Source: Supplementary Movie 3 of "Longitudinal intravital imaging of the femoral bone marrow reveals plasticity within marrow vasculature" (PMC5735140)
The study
The authors fix a small implant holding a gradient refractive index (GRIN) lens to the mouse femur, so that the same deep bone marrow region can be imaged repeatedly in living mice by multi-photon microscopy, over weeks to months.

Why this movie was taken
It is used to follow single B-lineage cells in the femoral marrow, for comparison with other bones. The mouse is CD19:tdRFP, in which cells of the B lineage express the red fluorescent protein tdRFP (shown in green). Quantum dots injected into the blood before imaging label the vasculature (shown in red); some can leak into the tissue. It was filmed 90 days after implantation. Left: fluorescence only. Right: the same view with computer-made cell objects and tracks; cyan marks small tdRFP+ cells (under 500 µm³), and yellow apparently marks large ones (over 500 µm³; the colour key is incomplete in the available text). 3D stacks were taken every 30 s; the printed clock (min:s) runs from 0:00 to 43:30. The field is about 150 µm across; the scale bar length is not certain.

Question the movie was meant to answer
How do tdRFP+ cells of different sizes behave over time in the femoral marrow?

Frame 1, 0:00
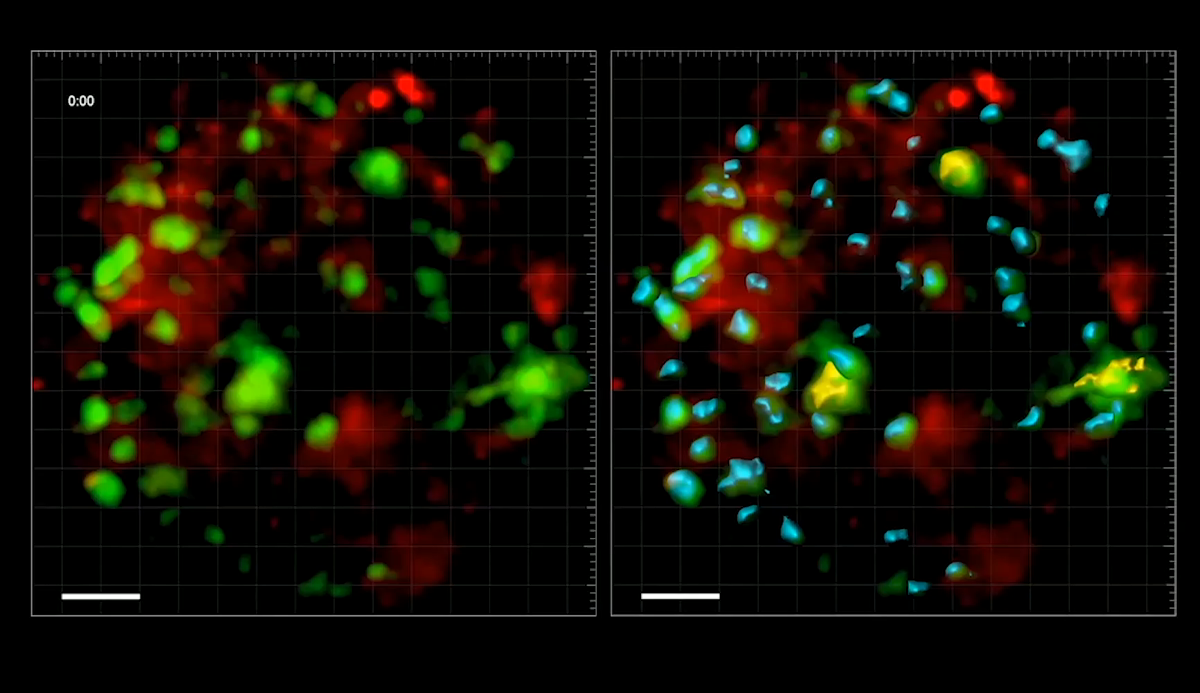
The femoral marrow is both a birthplace and a residence for B-lineage cells. From other work, precursors mature here among stromal cells that supply CXCL12 and IL-7, newly made and recirculating B cells exchange with the blood across thin-walled sinusoids, and plasma cells settle in survival niches for long periods. The tdRFP reporter stays on after CD19 is switched off, so it marks B cells and plasma cells alike, and size serves as a guide: 500 µm³ is a sphere about 10 µm across. In the tibia of the same reporter strain, 96% of cells above this size also carried the plasma-cell reporter Blimp1:GFP (PMC11466647), so large cells are probably plasma cells, with cycling precursors a lesser possibility; small ones are probably precursors, immature or mature B cells. The movie asks whether these classes move differently.

At this first time point, dozens of small tdRFP+ cells are scattered through the tissue, many of them beside a broad quantum-dot-labelled region that is probably a sinusoid, its blurred edge perhaps including leaked label. Only three sites hold large objects. One is a compact, rounded cell; the other two are irregular, one with a long extension, and have smaller cells pressed against them, so they may be tight clusters counted as one cell. Unlabelled gaps are presumably filled with other haematopoietic and stromal cells. Motility cannot be judged yet.

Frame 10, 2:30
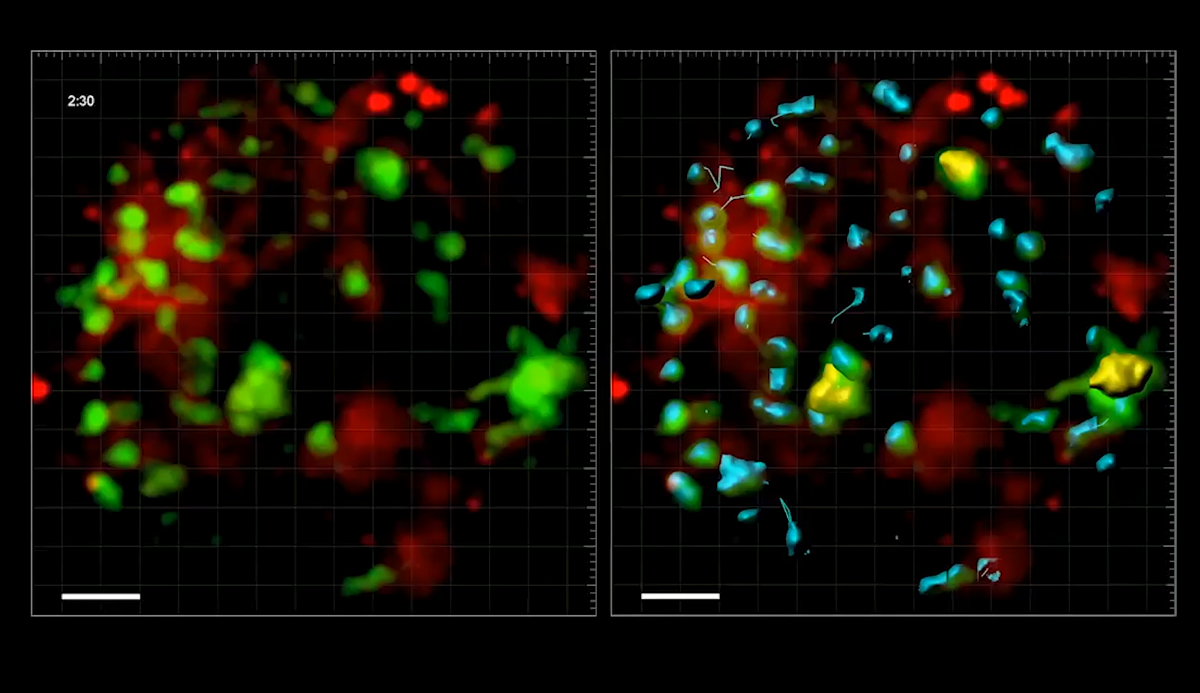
The small tdRFP+ cells are already motile, while the large ones hold their ground. Beside the probable sinusoid, several small cells change shape and neighbours within 2.5 minutes: one of a closely apposed pair stretches away toward the labelled region and ends up about a cell length off, and the short tracks there bend or zigzag. Cells carried by blood would probably vanish between 30 s stacks, so these are more likely crawling by actin-driven motility, along the vessel wall or in the tissue; a projected view cannot say which side. In other marrow studies, chemokines such as CXCL12 and adhesion through VCAM-1 tune such movement.

Not all small cells move: many lower in the field barely shift. The rounded large cell stays in place, as an adherent plasma cell might, though this is too short to show residence. The central large site loses its curved arm: it thins by 0:30 and lies off as a faint separate body at 1:00, so it was more likely a small neighbour moving away than a retracted protrusion.

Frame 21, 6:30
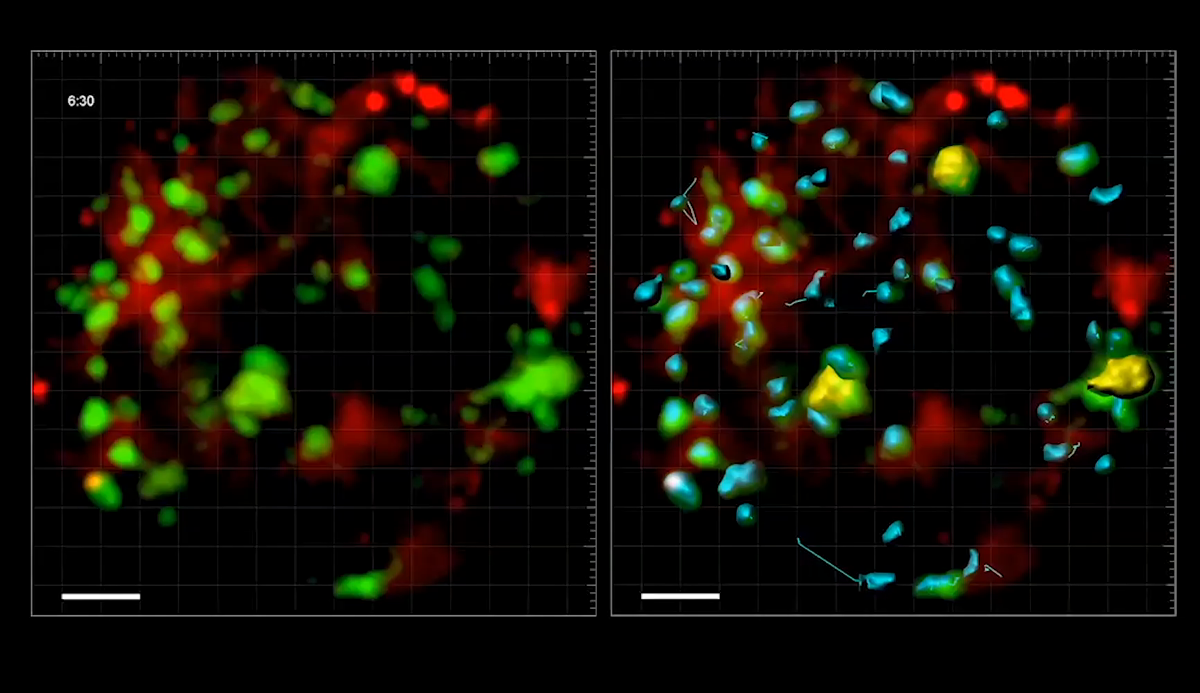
The small tdRFP+ cells move in short bouts broken by pauses. Below the probable sinusoid, one crawls about a cell length toward the labelled region between roughly 2:30 and 4:00, then stalls beside other tdRFP+ cells. Another peels away from the underside of the irregular large site, stretches and crawls about 8 µm along a faint quantum-dot-labelled strand by 6:00, then thins out at 6:30. Such starts and stops would fit cells pausing to adhere to stroma, vessel wall or neighbours, though those partners are not labelled here. The long straight track low in the field is weak evidence for fast migration, because its object drops out and is then rejoined across a gap with almost no visible tdRFP.

The large sites remain anchored. The compact cell rounds up with barely any shift, consistent with a plasma cell held by adhesion. The long extension at the irregular site persists and other small cells stay pressed against both irregular sites, which, with one neighbour now leaving, supports the cluster reading.

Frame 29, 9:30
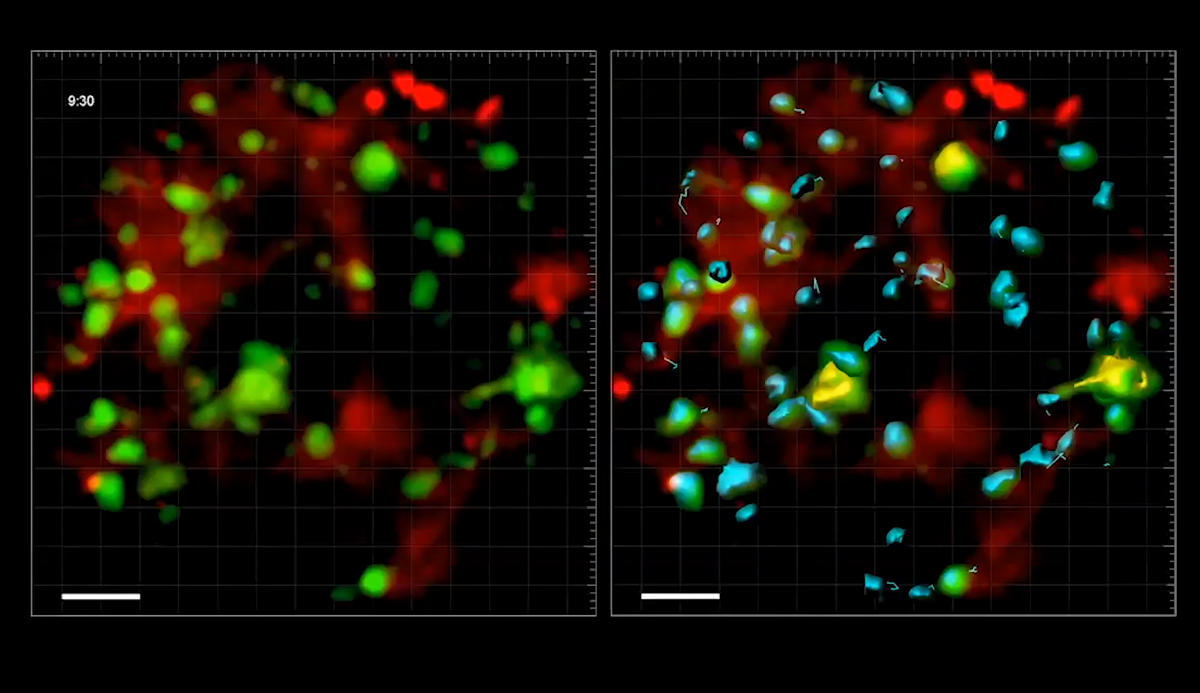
The small tdRFP+ cells keep rearranging in place near labelled vessels, while the large sites stay anchored. Below the irregular large site, several small cells now line up along a quantum-dot-labelled strand. One brightens almost in place from about 7:00 onward, suggesting that it rises into the imaged volume rather than crawling across it. The strand fills in at the same time, so a small change in depth could contribute; cells entering along a vessel wall would also fit, but the movie cannot show crossing.

Farther along this strand, an elongated tdRFP+ group resolves by 7:30 into a bright cell and fainter neighbours. The bright cell is round by 9:30, perhaps after retracting its protrusions and pausing beside the vessel. Near the upper vessels, another cell drifts roughly 6 µm in 3 minutes, consistent with slow crawling.

The compact large cell barely shifts, and the irregular site's extension persists through nine minutes, weakening the idea that it is a briefly passing neighbour.

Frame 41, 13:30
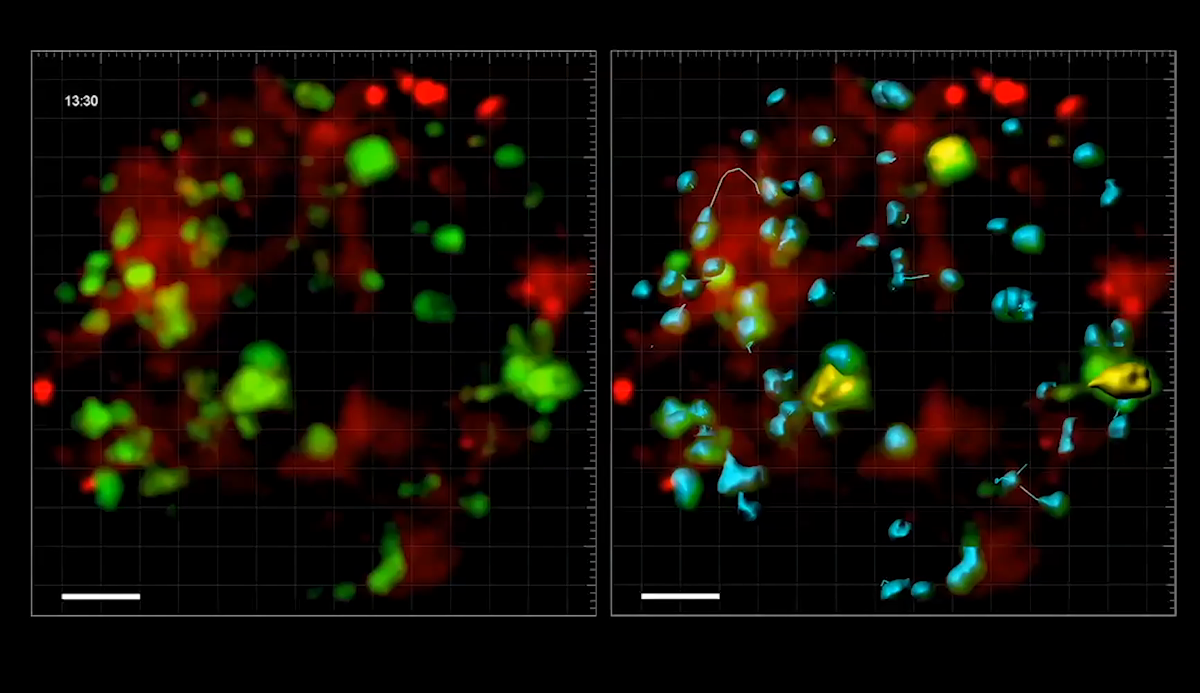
Small tdRFP+ cells now rearrange most strongly around the upper vessel, while the large sites hold their ground. A bright, elongated tdRFP+ cell body there gives way to smaller ones between 10:30 and 11:30, probably overlapping cells separating. One then curves along the vessel's edge, covering about 20 µm in roughly three minutes. That pace fits crawling rather than free flow, perhaps with integrins gripping the sinusoid wall, but whether it is inside or outside is unresolved. Its endpoint is less certain because it meets a cell already sitting there.

By the lower vessel, the round bright cell elongates again without travelling far, consistent with repolarising after a pause, although a neighbour may contribute. Farther up that strand, a small cell comes along the labelled line and joins the cell that brightened earlier, making a wide pair by 11:00–12:00. One member then leaves: a process points off the strand at 13:00 and a whole tdRFP+ body lies about 12 µm away at 13:30. What stays behind is dim, and vessel label weakens there too, so departure and a depth change may both act.

The compact large cell shifts only 1–2 µm. At the irregular site, the long extension thins and breaks up while a bright lobe bulges from the core after 10:30, reaching by 13:30 toward a small neighbour that has sat there since the start.

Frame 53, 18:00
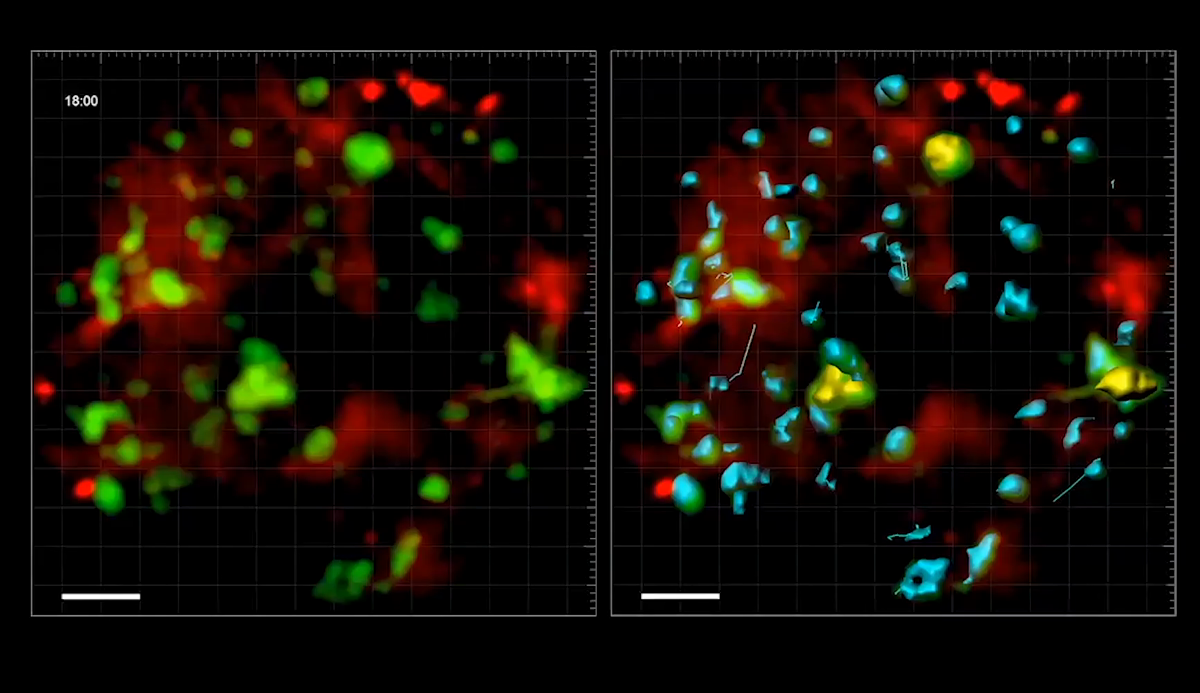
A small tdRFP+ cell beneath the irregular large site repolarises and crawls on, the clearest single-cell movement so far. Having peeled off the nearby vessel strand, it rests at 14:00, extends a process in a new direction by 14:30, and stretches as it covers about 17 µm by 16:30; it then shortens and slips back a few micrometres. A burst near 9 µm/min, with elongation preceding displacement, fits actin-driven crawling; a chemokine cue or physical obstacle could cause the turn, but neither is visible. The cell it left on the strand rounds and brightens almost in place, so it may be contracting or rising into the volume. In the marrow interior, another cell that had lain on a labelled strand shrinks at its edge and is gone by 18:00, by leaving or by sinking out of the volume.

By the upper vessel, separate tdRFP+ bodies join into elongated chains by 15:30–16:30, then partly resolve around one bright, compact body. Contact is likely, but overlap in depth remains possible.

The large sites stay anchored. The irregular site's extension is continuous again by 15:00, so its earlier break-up was not lasting retraction. The lobe on its other side grows until it overlaps the small settled neighbour.

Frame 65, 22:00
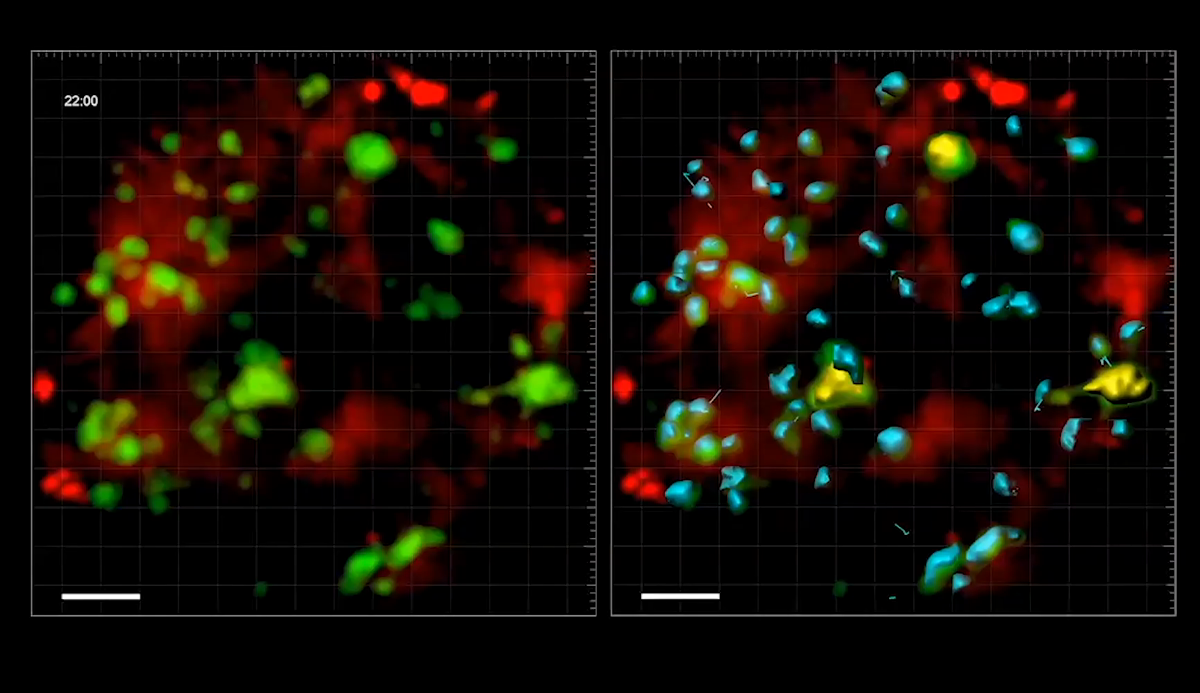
The group by the upper vessel now loosens, showing that its bright compact body at 18:00 was at least two small tdRFP+ cells overlapping or in contact. It becomes two lobes by 20:00 and distinct rounded bodies by 21:30, so a short-lived cluster is more likely than one large cell; nothing shows division. Toward the lower marrow, another small cell crawls roughly 8 µm by 20:00, elongating on the way, then stops among neighbours, another move-and-pause bout.

At the irregular large site, the upper lobe narrows to a point through 21:30; at 22:00 the core is rounder and a small separate body lies about where a neighbour sat before the lobe grew. Either the core bulged against a settled neighbour and drew back, or a mobile cell filled the gap for a while; the core and its long extension stay put in both cases. Near the lower vessel, two cells elongate end to end, perhaps guided by its wall. A round cell nearby fades after 20:30 as a vessel strand becomes visible; depth shift or departure could explain that, but entry into blood is not shown.

The compact large cell remains anchored.

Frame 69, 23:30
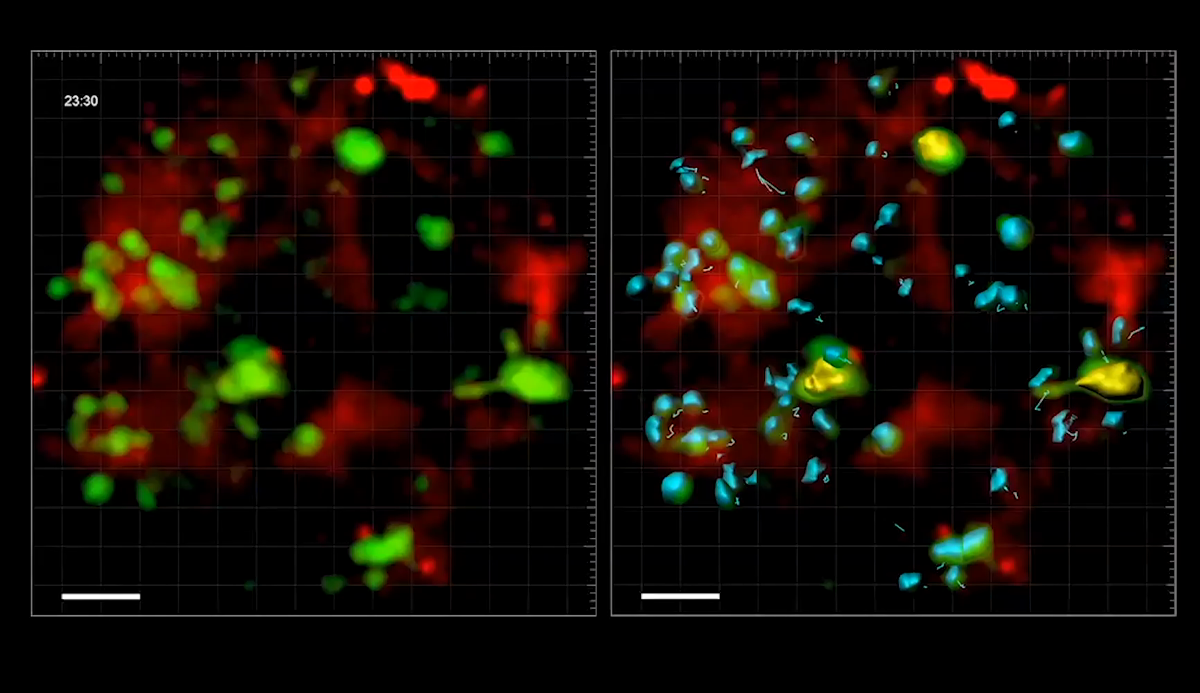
The paired tdRFP+ cells beside the lower vessel stop spreading and pull into a compact unit. Their combined length falls from roughly 28 to 16 µm, mostly by 23:00, which fits actomyosin contraction as cells retract their ends, though overlap in depth could exaggerate it. Their end-to-end stretch was therefore brief rather than the start of sustained migration along the wall.

By the upper vessel, two tdRFP+ bodies close up again into one thick, elongated profile. A thin process reaches toward the marrow interior at 22:30, meeting a faint small cell already lying there; by 23:00 the process is gone while that cell remains, so this looks like a brief protrusion and touch. In the lower marrow, another cluster opens into a ring of separate cells around a quantum-dot-labelled centre, so these contacts are probably loose and reversible.

The compact cell and both irregular sites shift about 3 µm together with the vessels, so this is tissue movement; all three stay anchored relative to their surroundings, and the long extension persists.

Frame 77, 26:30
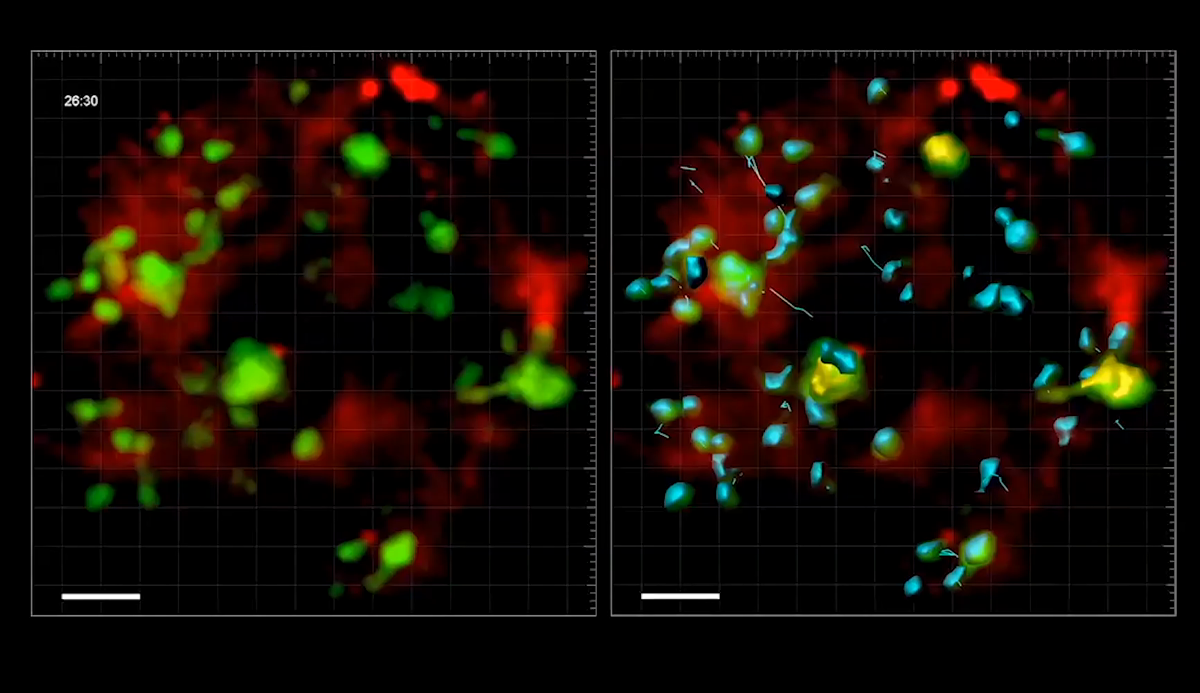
Small tdRFP+ cells regroup rather than leave: contacts tighten at the upper vessel and loosen at the lower one. By the upper vessel, the thick, elongated profile shortens into a compact, angular body by 24:30 and stays that way, with a short tail toward the marrow interior at 26:30. Cells may be contracting and packing together, or stacking in depth. The long track into this group is weak evidence for recruitment, since a faint object vanishes just as the track jumps.

Beside the lower vessel, the compact unit lengthens again by 25:00, then resolves into a bright cell and a dimmer one about 13 µm apart. The earlier shortening was therefore reversible, with no lasting adhesion. In the lower marrow, the ring breaks into two small pairs as other members fade or move off.

The large sites stay anchored. The central site's upper lobe merges visually with its core again, while the irregular site's extension dims and its tip neighbour separates, further evidence of mobile cells around resident ones.

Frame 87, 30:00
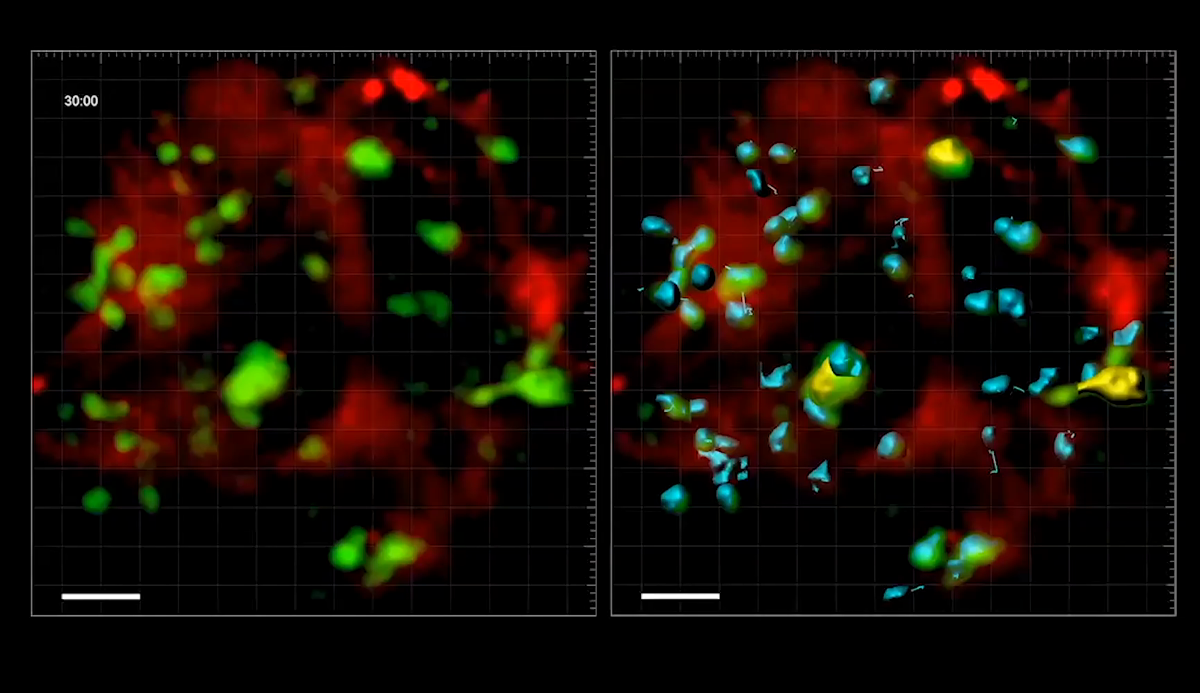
The cluster by the upper vessel loosens again, so the compact body at 26:30 was several small tdRFP+ cells in temporary contact. By 27:00 it opens into lobes, and its apparent tail is a separate cell by 27:30, which corrects my reading of a tail. Cells on the group's other side pack together by 27:30, then resolve into a stretched chain with one cell apart by 30:00. Such exchange of partners points to weak, reversible adhesion, though overlap in depth contributes. Farther up this vessel, an elongated cell rounds up between 28:00 and 30:00 without travelling, as in a pause.

Beside the lower vessel, a third cell is distinct at 29:00 and then presses against one of the pair, while the other brightens in place. In the marrow interior, a small cell brightens as a nearby vessel strand appears, so a depth shift is likelier than arrival.

All three large sites stay anchored. The irregular site's extension is bright and continuous again from 27:30, so its dimming was not retraction.

